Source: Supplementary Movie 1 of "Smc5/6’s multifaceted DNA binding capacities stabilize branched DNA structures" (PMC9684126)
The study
The authors use dual-trap optical tweezers with scanning confocal fluorescence to watch purified budding yeast Smc5/6, an SMC protein complex, on different forms of DNA. This is an in vitro experiment; there are no cells.

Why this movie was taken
It is part of the basic description of wild-type Smc5/6 on DNA. One λ phage DNA molecule (48.5 kbp) is tethered between two 4.89 µm beads, in 20 nM Cy3-labelled Smc5/6 (green) and 2 mM ATP. The DNA itself is not labelled. The beads are moved apart, taking the tether from low force (about 5 pN, beads about 10 µm apart, all double-stranded) to high force (about 60 pN, 19-22 µm apart), where parts of the duplex can peel into single strands from internal nicks or untethered ends. It is a single panel of continuous 2D scans with axes in µm; the clock below runs from 0.0 to 48.13 s over 47 frames, about 1 s apart. The lower part of the last scan is black.

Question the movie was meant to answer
Where is Smc5/6 signal seen along the DNA, and does its position or brightness change as the tether is stretched?

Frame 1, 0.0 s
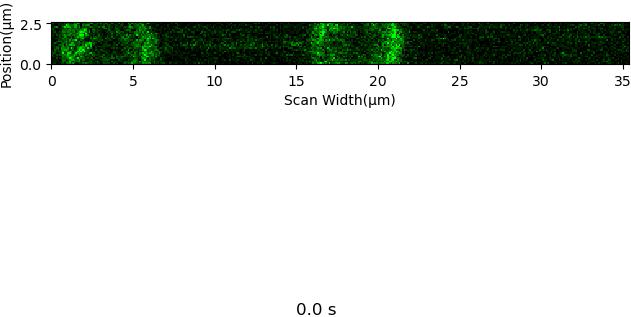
Smc5/6 is a ring-shaped SMC ATPase built on an Smc5-Smc6 heterodimer, closed by a kleisin and carrying further Nse subunits. In cells it helps maintain the genome during replication and recombinational repair. From other work, it binds both double- and single-stranded DNA, and ATP binding and hydrolysis by its heads control how it engages and entraps DNA. Here 20 nM labelled complex with 2 mM ATP can exchange between solution and one λ duplex. Pulling the duplex towards 60 pN can peel one strand away from nicks or free ends, exposing single strands and ss-dsDNA junctions, so the experiment asks whether the complex prefers those structures to intact duplex.

At present the DNA is under low tension and should be fully double-stranded: the bead surfaces are roughly 10 µm apart, well short of λ DNA's ~16.5 µm contour length. Smc5/6 gives only a faint, thin, patchy line along the tether axis, barely above the solution background, with no distinct bright focus. That suggests sparse or short-lived binding to duplex, though one scan cannot separate these. The much stronger Cy3-channel signal at the bead edges probably comes from adsorbed protein or bead fluorescence, and does not report binding to the tether.

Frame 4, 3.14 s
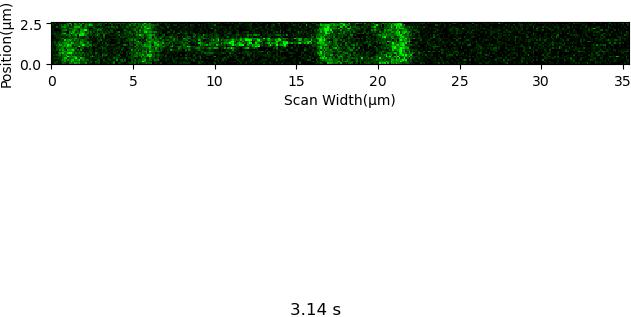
Smc5/6 is now clearly associated with intact duplex, when pulling has barely begun. Over about 3 s the faint line becomes a distinct, patchy track, strongest from its middle toward the right-hand bead, and its signal rises in every scan to more than four times the starting level. Most of this rise comes while the beads stay about 10.1 µm apart; only in the last scan has the right-hand bead moved off, by about 0.3 µm. Peeling is not expected at this extension, so the signal needs no force-generated single strand.

Complexes from solution are probably loading at many sites. At 20 nM, a duplex with thousands of potential sites could gain visible protein in seconds. However, an unlabelled tether settling into the confocal plane could produce a similar rise. The track also shifts sideways and widens between scans, consistent with slack DNA fluctuating thermally and carrying bound protein with it. That movement makes it unsafe to treat the patches as fixed complexes, or to infer sliding or DNA compaction from them.

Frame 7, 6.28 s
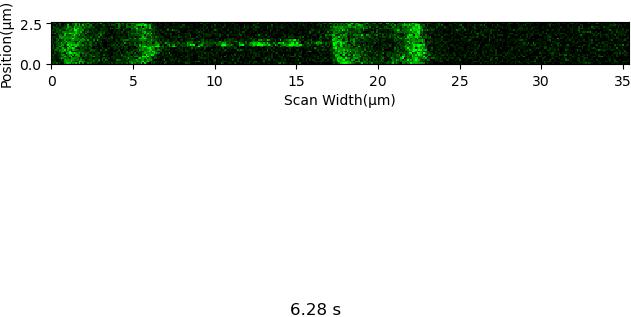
The duplex is being extended steadily, and Smc5/6 stays on it. The right-hand bead moves away by nearly 1 µm while the other holds still, widening the gap to about 11.5 µm. That is still only about 70% of λ DNA's contour length, so the pull should mainly be straightening thermal bends, with no strand peeling expected.

The Smc5/6 track dims, broadens, then sharpens into a thin line. This back-and-forth fits a slack tether still wandering during each scan, so the final narrowing is not yet proof of tension, nor the brightness swings of unbinding and rebinding. The stronger central-to-right stretch persists and ends up slightly farther right, roughly as expected if bound complexes ride with the extending DNA. Sliding or exchange with solution could look the same. A patch about three-quarters of the way toward the moving bead is the most prominent site in the last two scans, but two scans cannot show that it lasts. Otherwise duplex binding looks distributed, though uneven.

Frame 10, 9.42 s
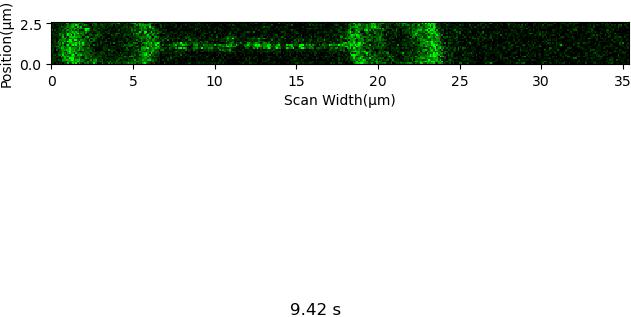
Smc5/6 stays spread along intact duplex while the pull continues at about 0.3 µm/s, opening the bead gap to about 12.4 µm. That is about three-quarters of λ DNA's contour length. The added extension should therefore mostly be taken from the thermal bends of the double helix, against what standard DNA elasticity predicts to be well under 1 pN, with no peeling expected.

The protein track now runs almost from bead to bead, including the stretch next to the moving bead that was faint before, and its middle-to-right bias is weaker. New binding or one-dimensional diffusion could even out the protein, but so could a straighter tether staying better in focus. The line stays fairly thin yet still shifts by a few tenths of a micrometre, so the DNA is not fully taut. Many patches change from scan to scan, but those just past the middle and three-quarters of the way along recur at nearly the same fraction of the tether in all three scans. That is a first hint of complexes staying on their DNA sites as it extends, although neither yet dominates the track.

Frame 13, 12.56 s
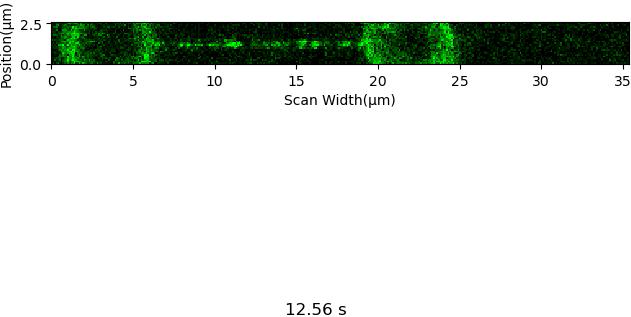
Smc5/6 remains spread over intact duplex, and in the latest scan its signal separates into short clusters with darker DNA between them, reaching nearly from bead to bead. Pulling continues at about 0.3 µm/s and the bead gap is now roughly 13 µm, about 80% of λ DNA's contour length. Standard elasticity still predicts around 0.5 pN for bare DNA, far below the peeling range, so these clusters do not require single-stranded DNA.

The track first broadens and partly doubles, then thins and dims, and finally straightens into compact patches. The doubling most likely comes from the DNA moving sideways between scan lines, not from two strands separating. Less thermal wandering would sharpen groups of bound complexes that were previously blurred, although binding and unbinding could contribute. A patch about two-fifths of the way from the stationary bead appears in several scans, so it may mark longer-lived binding, but it is not yet clearly brighter than its neighbours.

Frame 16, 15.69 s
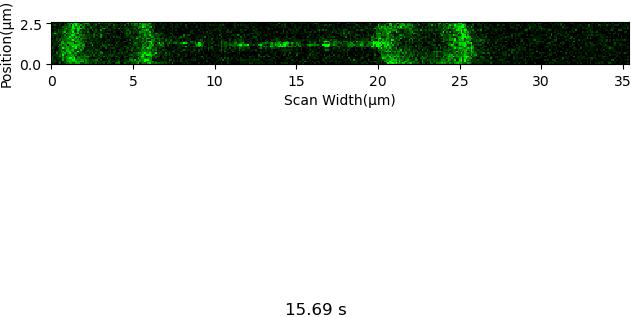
Some Smc5/6 now appears to stay at a fixed site on the duplex and ride along as the DNA extends. One patch about three-quarters of the way toward the moving bead can be followed through all four scans. It shifts by about 0.7 µm while that bead moves 0.9 µm, so its fractional position along the tether hardly changes. That is what stably bound protein would do, and it argues against rapid sliding there, although neighbouring complexes exchanging could still mimic it. The patch about two-fifths along and another just past the middle also recur at unchanged fractions, so the whole pattern is stretching with the DNA.

Binding elsewhere looks less steady. A gap opens in the last scan nearer the stationary bead, which could be unbinding or noisy sampling of few molecules.

The track stays confined to a thin, straight line in the last two scans, as tension suppresses thermal wandering. At about 14.3 µm, some 87% of contour length, bare DNA should carry only about 1 pN, so peeling remains unlikely.

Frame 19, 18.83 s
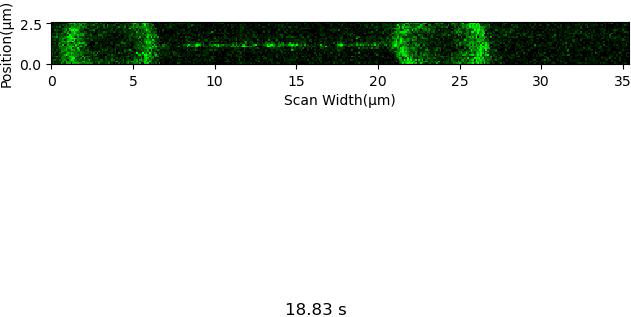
Part of the Smc5/6 pattern is now holding in register with the DNA. The patch about three-quarters of the way toward the moving bead persists in every scan, travelling roughly 0.8 µm while that bead moves about 1 µm. It has now kept its fractional position for over 6 s, strengthening the case for long-lived binding at a fixed site over rapid sliding. A sparse stretch just inward of it also recurs in the last three scans, so neighbouring complexes are not quickly spreading into it.

The earlier gap nearer the stationary bead, by contrast, largely fills in, so it was probably brief exchange or sampling noise. DNA right beside that bead now looks sparse.

The bead gap reaches about 15.3 µm, or 93% of contour length, where bare DNA should carry about 4 pN. The track tightens into a very thin line as thermal wandering is suppressed. Smc5/6 is thinning gently: total signal on the tether falls to roughly three-quarters of its level a few seconds ago. Bleaching faster than replacement, or net unbinding, could cause this. The pattern itself survives this modest tension, and peeling is still not expected.

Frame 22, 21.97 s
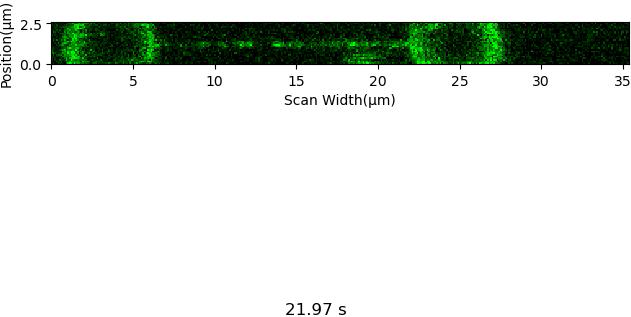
Smc5/6 stays on intact duplex as the DNA leaves its easily extended regime. The bead gap widens to about 16.1 µm, roughly 98% of contour length, where bare DNA should carry some 15-20 pN. The movie itself now shows tension building: the stationary bead, unmoved until about 20 s, has been pulled nearly 0.1 µm out of its resting place toward the other bead. The load is still far below the ~60 pN usually needed for peeling.

The long-lived patch keeps its place about three-quarters of the way along while moving outward with the DNA, extending the evidence for stable binding there. The sparse stretch just inward of it, however, gains a small patch in the middle scans and is largely filled at the end. The earlier suggestion that protein was not spreading into it therefore holds only briefly; new binding, or short-range sliding, could have filled it.

In the last scan, a streaky signal lies beside the tether near the moving bead. Because it appears in one scan, off the DNA axis, it is most likely a Cy3-protein aggregate drifting past. A loose DNA strand carrying protein is possible but less likely, and it should not be counted as tether binding.

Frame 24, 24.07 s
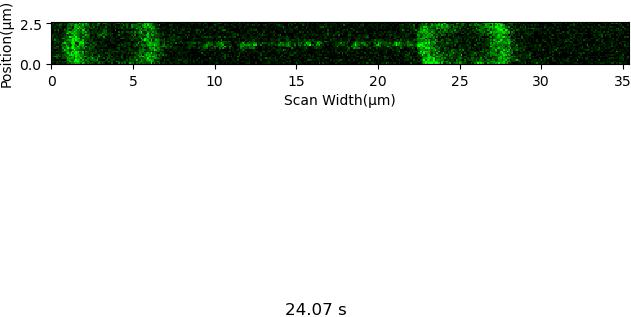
Smc5/6 keeps its patchy pattern on intact duplex as tension climbs steeply. The bead gap reaches about 16.6 µm, the full contour length, where bare DNA should carry roughly 30-45 pN, and the stationary bead is now dragged about 0.15 µm from rest. Stretching of the helix itself contributes, but peeling is still not expected. No new focus appears. Total Smc5/6 signal is down by about a quarter from its level at 10-15 s, a gradual loss that bleaching or net unbinding could explain.

The long-lived patch remains about three-quarters of the way along, and another roughly a third of the way along also holds, consistent with stable binding at several sites. The sparse stretch just inward of the first patch reopens, so its earlier filling was brief exchange or noise, not lasting spread. DNA beside the stationary bead is sparse again.

The off-axis signal becomes an intense, compact streak close to the tether, then vanishes within about a second, leaving no added protein on the DNA. Together with a small speck in free solution beyond the moving bead, this favours a passing Cy3 aggregate over a loose DNA strand.

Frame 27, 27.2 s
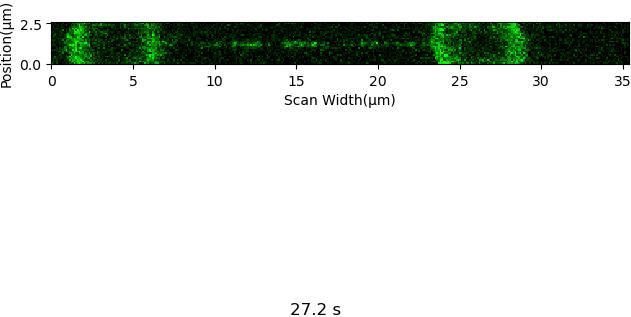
The DNA now reaches its overstretching force, with Smc5/6 still distributed along it. The stationary bead has been dragged about 0.3 µm from rest by 26 s and then goes no farther, although the other bead keeps retreating and the gap opens to 17.3 µm, 105% of contour. A tether that lengthens without pulling harder is the signature of the overstretching plateau, and elasticity puts about 60 pN at the 17.0 µm gap where the plateau begins. Peeling, internal melting or conversion to stretched but paired S-DNA can all supply that length (PMC4081069); the movie cannot yet tell which.

The protein sits in three clearer groups: near one third of the way toward the moving bead, just past the middle, and from about three quarters onward. The first and third continue the long-lived patches, so stable binding appears to survive rising force. The sparse stretch before the third group widens, mainly in the last scan. Loss or exchange of a few complexes is the simplest cause; local DNA lengthening is possible, but bare duplex and naked single strand would look alike here. DNA near the stationary bead also remains sparse. No compact new focus marks a likely junction, and no off-axis streak returns.

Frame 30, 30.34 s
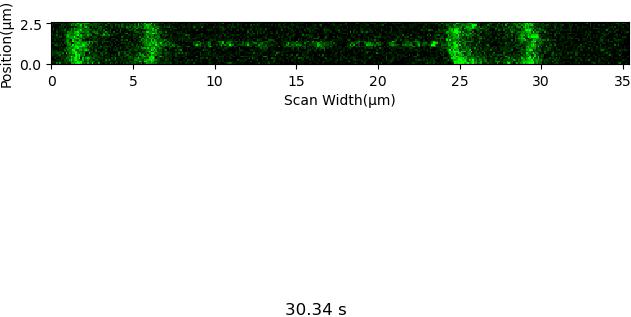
The DNA is lengthening at constant tension, and Smc5/6 shows that it no longer stretches evenly. The bead gap grows at the same ~0.3 µm/s to about 18.3 µm, roughly 111% of contour, while the stationary bead stays at the same displacement, so the tether remains on its overstretching plateau. Until now the Smc5/6 pattern expanded in proportion to the gap. Over this interval the labelled DNA from near the stationary bead through the three-quarters patch lengthens by only about 2%, against 5% for the whole tether, and that patch slips back to about 72% of the way along. Most of the new length is therefore being added beyond it, toward the moving bead.

Smc5/6 divides into shorter clusters along most of the tether, with no overall loss over these scans. A small gap is opening just outward of the three-quarters patch. The sparse stretch between the second and third groups narrows, so its earlier widening was probably exchange or sampling noise.

In the last scan, a compact brighter spot appears about 1.2 µm from the moving bead. It could be Smc5/6 at an early junction, but a newly bound cluster on duplex would look the same; persistence or growth would strengthen the junction reading.

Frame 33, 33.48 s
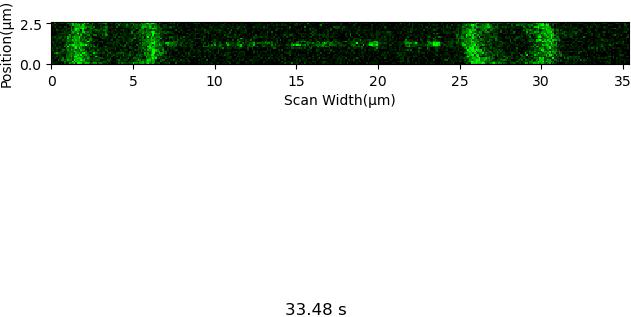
Smc5/6 is beginning to gather into foci while the tether is still being pulled. The bead gap reaches about 19.2 µm, roughly 117% of contour length, at unchanged tension. The patch that had ridden three-quarters of the way along tightens into a compact focus and brightens in each scan, to about twice its level at 27-28 s. The spot near the moving bead fades and broadens, then ends brighter than when it appeared; a different cluster may have replaced it, but signal there is clearly gaining.

Lengthening remains uneven. While the bead advances about 1 µm, the middle groups and the new focus move by no more than about 0.3 µm. The weakly labelled DNA between the outer spot and the bead grows from about 1.2 to 2.1 µm, and the gap on the outward side of the compact focus widens over successive scans to about 1.1 µm. Peeling from an end or nick, or another overstretching transition, could produce both. The foci flank these growing dark segments, as expected for Smc5/6 at ss-dsDNA junctions. The segments themselves, if single-stranded, are not densely coated.

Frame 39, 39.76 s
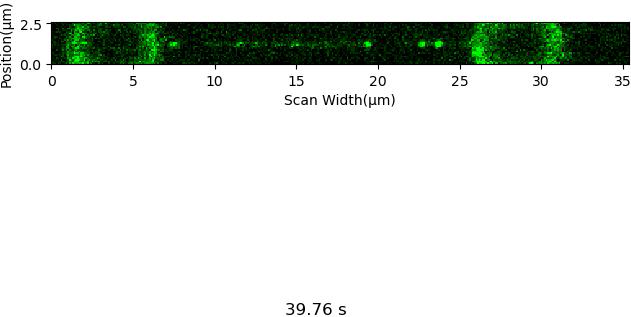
Smc5/6 is now concentrated at four discrete sites. Two were already bright at 34.5 s, before pulling ended: the focus two-thirds of the way along, probably the old three-quarters patch on DNA that has been left behind, and the outer member of a pair near the moving bead. The moving bead stops by about 35.6 s at a gap of 19.7 µm (120% of contour). During the hold, the pair's inner member and a focus beside the stationary bead gain most, while the rest of the track dims slightly.

The DNA keeps rearranging although its ends are fixed. The two-thirds focus moves about 0.3 µm toward the stationary bead, and the labelled track behind it shortens by about 2%, whereas the pair, about 1 µm apart, stays put. The stretch between them empties of its last faint signal and is about 2.5 µm wide at the end. The stationary bead has not relaxed, so this is not simple loss of tension; probably the converted segment grows while overstretched DNA elsewhere shortens.

The foci border dark stretches, which suggests that Smc5/6 accumulates at ss-dsDNA junctions of peeled segments without coating the single strands, though unlabelled DNA leaves this unproven. Recruitment from solution or along duplex could feed them. The dimming elsewhere could be unbinding, bleaching or both.

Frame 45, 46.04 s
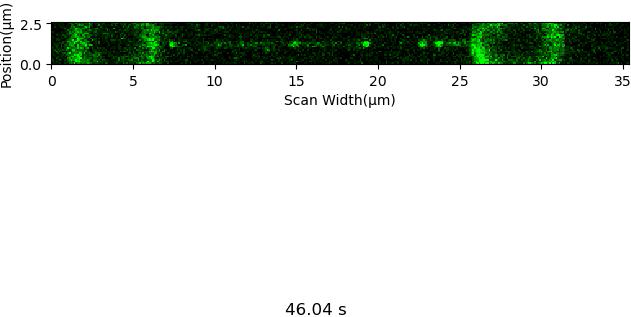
Smc5/6 now holds steady at the sites it enriched, as expected if it binds stable structures in DNA kept at fixed, high extension. The bead gap stays near 19.7 µm, and the pair near the moving bead, the two-thirds focus and the one beside the stationary bead appear in every scan. The pair does not move; the two-thirds focus creeps only about 0.1 µm farther toward the stationary bead. This adds over 6 s of residence without sliding away or merging, despite 2 mM ATP. None of the foci dims beyond scan-to-scan variation, so bleaching or loss is slow, or is offset by exchange with unbleached complexes.

Elsewhere, probably on remaining duplex, signal flickers between one-fifth and two-thirds along, although a patch just short of halfway recurs. The roughly 2.5 µm gap between the two-thirds focus and the pair is now essentially dark, supporting a converted segment flanked by junctions. Outside the pair, though, a short track lies toward the moving bead from about 43 s and is clearest at 46 s. Brief binding is possible there, so that outermost DNA cannot safely be called single-stranded.

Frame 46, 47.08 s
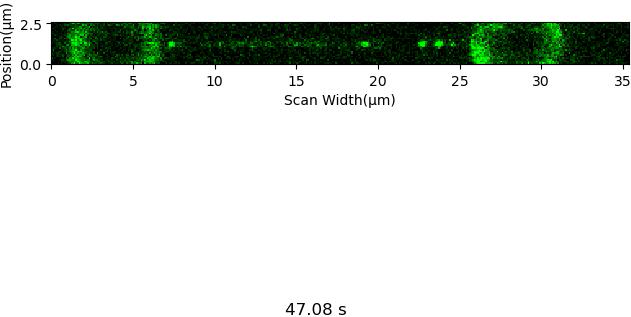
Smc5/6 does not visibly redistribute over this second. With the bead gap still near 19.7 µm, the pair near the moving bead, the focus two-thirds along and the one beside the stationary bead all stay in place. None of the four weakens beyond scan-to-scan noise. This adds a little to the evidence for long residence at fixed structures, probably ss-dsDNA junctions, although unlabelled DNA still leaves their identity inferred.

Binding between these sites remains less stable. The patch just short of halfway fades back into the faint, broken track, so its earlier recurrence is weak evidence for a persistent site. Outside the pair, the short track shrinks to a small spot, consistent with brief binding by a few complexes, though photon noise could contribute. The roughly 2.5 µm gap inward of the pair stays dark, so Smc5/6 is still not detectably coating or spreading into that probably converted segment.

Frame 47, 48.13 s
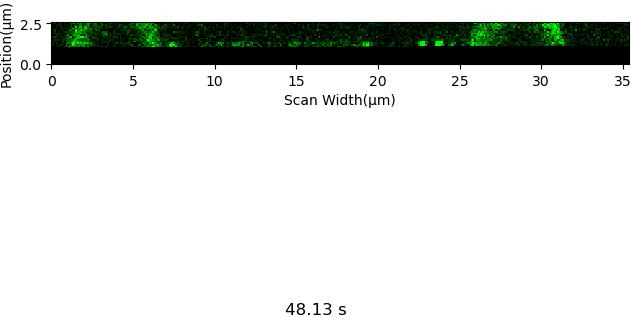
Smc5/6 stays on its enriched sites to the end of the movie, with no visible redistribution. The bead gap holds near 19.7 µm, and the pair near the moving bead, the two-thirds focus and the weaker one beside the stationary bead all keep their places. This scan stops at about the tether axis, so the foci look cut off and their brightness cannot be compared with earlier scans; the missing signal is not unbinding.

A weak spot just outside the pair recurs where one lay a second ago, making real binding there more likely than photon noise. The roughly 2.5 µm gap inward of the pair remains dark.

Overall, Smc5/6 begins as a patchy, distributed track on duplex and ends in a few lasting foci after overstretching. That fits preferential, stable binding at ss-dsDNA junctions. The stationary bead, still displaced by about 0.3 µm, shows that the tether remains under high tension, but this movie labels neither DNA form and has no calibrated force trace, so junction identity remains an inference.

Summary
Smc5/6 is a ring-shaped SMC ATPase that binds DNA and can exchange with complexes in solution. At 0 s its signal on the slack tether is barely detectable; by about 3 s it forms a patchy track on DNA that should still be fully duplex. As the beads separate from 10 to about 16.6 µm (3-24 s), the tether straightens and the patches move apart in proportion, as stably bound complexes would; total signal peaks near 10 s and declines by about a third by 25 s. From about 20 s the stationary bead is dragged toward the other, and from 26 s, at a 17.0 µm gap, it stops yielding although pulling continues: the overstretching plateau. From about 27-30 s the tether lengthens unevenly, mostly toward the moving bead, and between 31 and 34.5 s Smc5/6 gathers into foci bordering growing dark stretches, probably ss-dsDNA junctions beside peeled strands. Pulling ends by 35.6 s at 19.7 µm. Four foci are established by 39.8 s and last until 48.13 s, while the remaining track is faint.

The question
Smc5/6 is first seen as an uneven track along most of the duplex (12.56 and 24.07 s), without a dominant focus. Stretching the duplex up to the plateau does not rearrange it, although it dims; overstretching does. Foci and gaps appear by 33.48 s, and from 39.76 s a pair near the moving bead, one focus two-thirds along and a weaker one beside the stationary bead dominate without dimming. Their places are still visible at 48.13 s, although that scan is incomplete. The movie therefore answers the position and brightness question clearly for this one tether. It answers only partly whether junctions are preferred, because it shows no DNA form and only an uncalibrated sign of tension, and bleaching may contribute to dimming elsewhere. In other work Smc5/6 is enriched at ss-dsDNA junctions, but also on single strands (PMC9756111).

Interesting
First, the foci arise during the plateau, not simply after pulling. The two-thirds focus and the outer one of the pair are bright by 34.5 s; the other two gain most over the next 5 s of holding. Enrichment thus follows conversion of the DNA within seconds. The two-thirds focus probably grows on the patch that had kept its place three-quarters along from about 5 to 26 s, so protein already bound nearby may be captured as a junction arrives. Confidence is moderate; step-stretching with a force trace and single-molecule counting would show whether protein comes from solution or along the DNA.

Second, the DNA between the two-thirds focus and the pair empties to a dark stretch of about 2.5 µm. After the bead stops, the two-thirds focus still moves about 0.5 µm toward the stationary bead while the pair stays fixed, as if the converted segment keeps growing at constant extension. Smc5/6 may hold junctions while leaving tensioned single strands largely uncoated, or the dark DNA may be paired S-DNA. In the paper's ATPase-mutant movie with RPA, mutant Smc5/6 sits mainly in islands between RPA-coated tracts, so a bright focus could also be a short remnant of duplex that kept its protein. Labelled RPA with the wild type, and defined gapped DNA, would separate these.

Third, several duplex patches kept their fractional positions until about 25 s despite ATP. This could be stable engagement or topological entrapment, rather than translocation. On duplex elsewhere the complex diffuses, but is fairly static at low salt (PMC9756111). Confidence is moderate, since local exchange could mimic it; kymographs, photobleaching recovery, high-salt washes and ATPase mutants would discriminate.

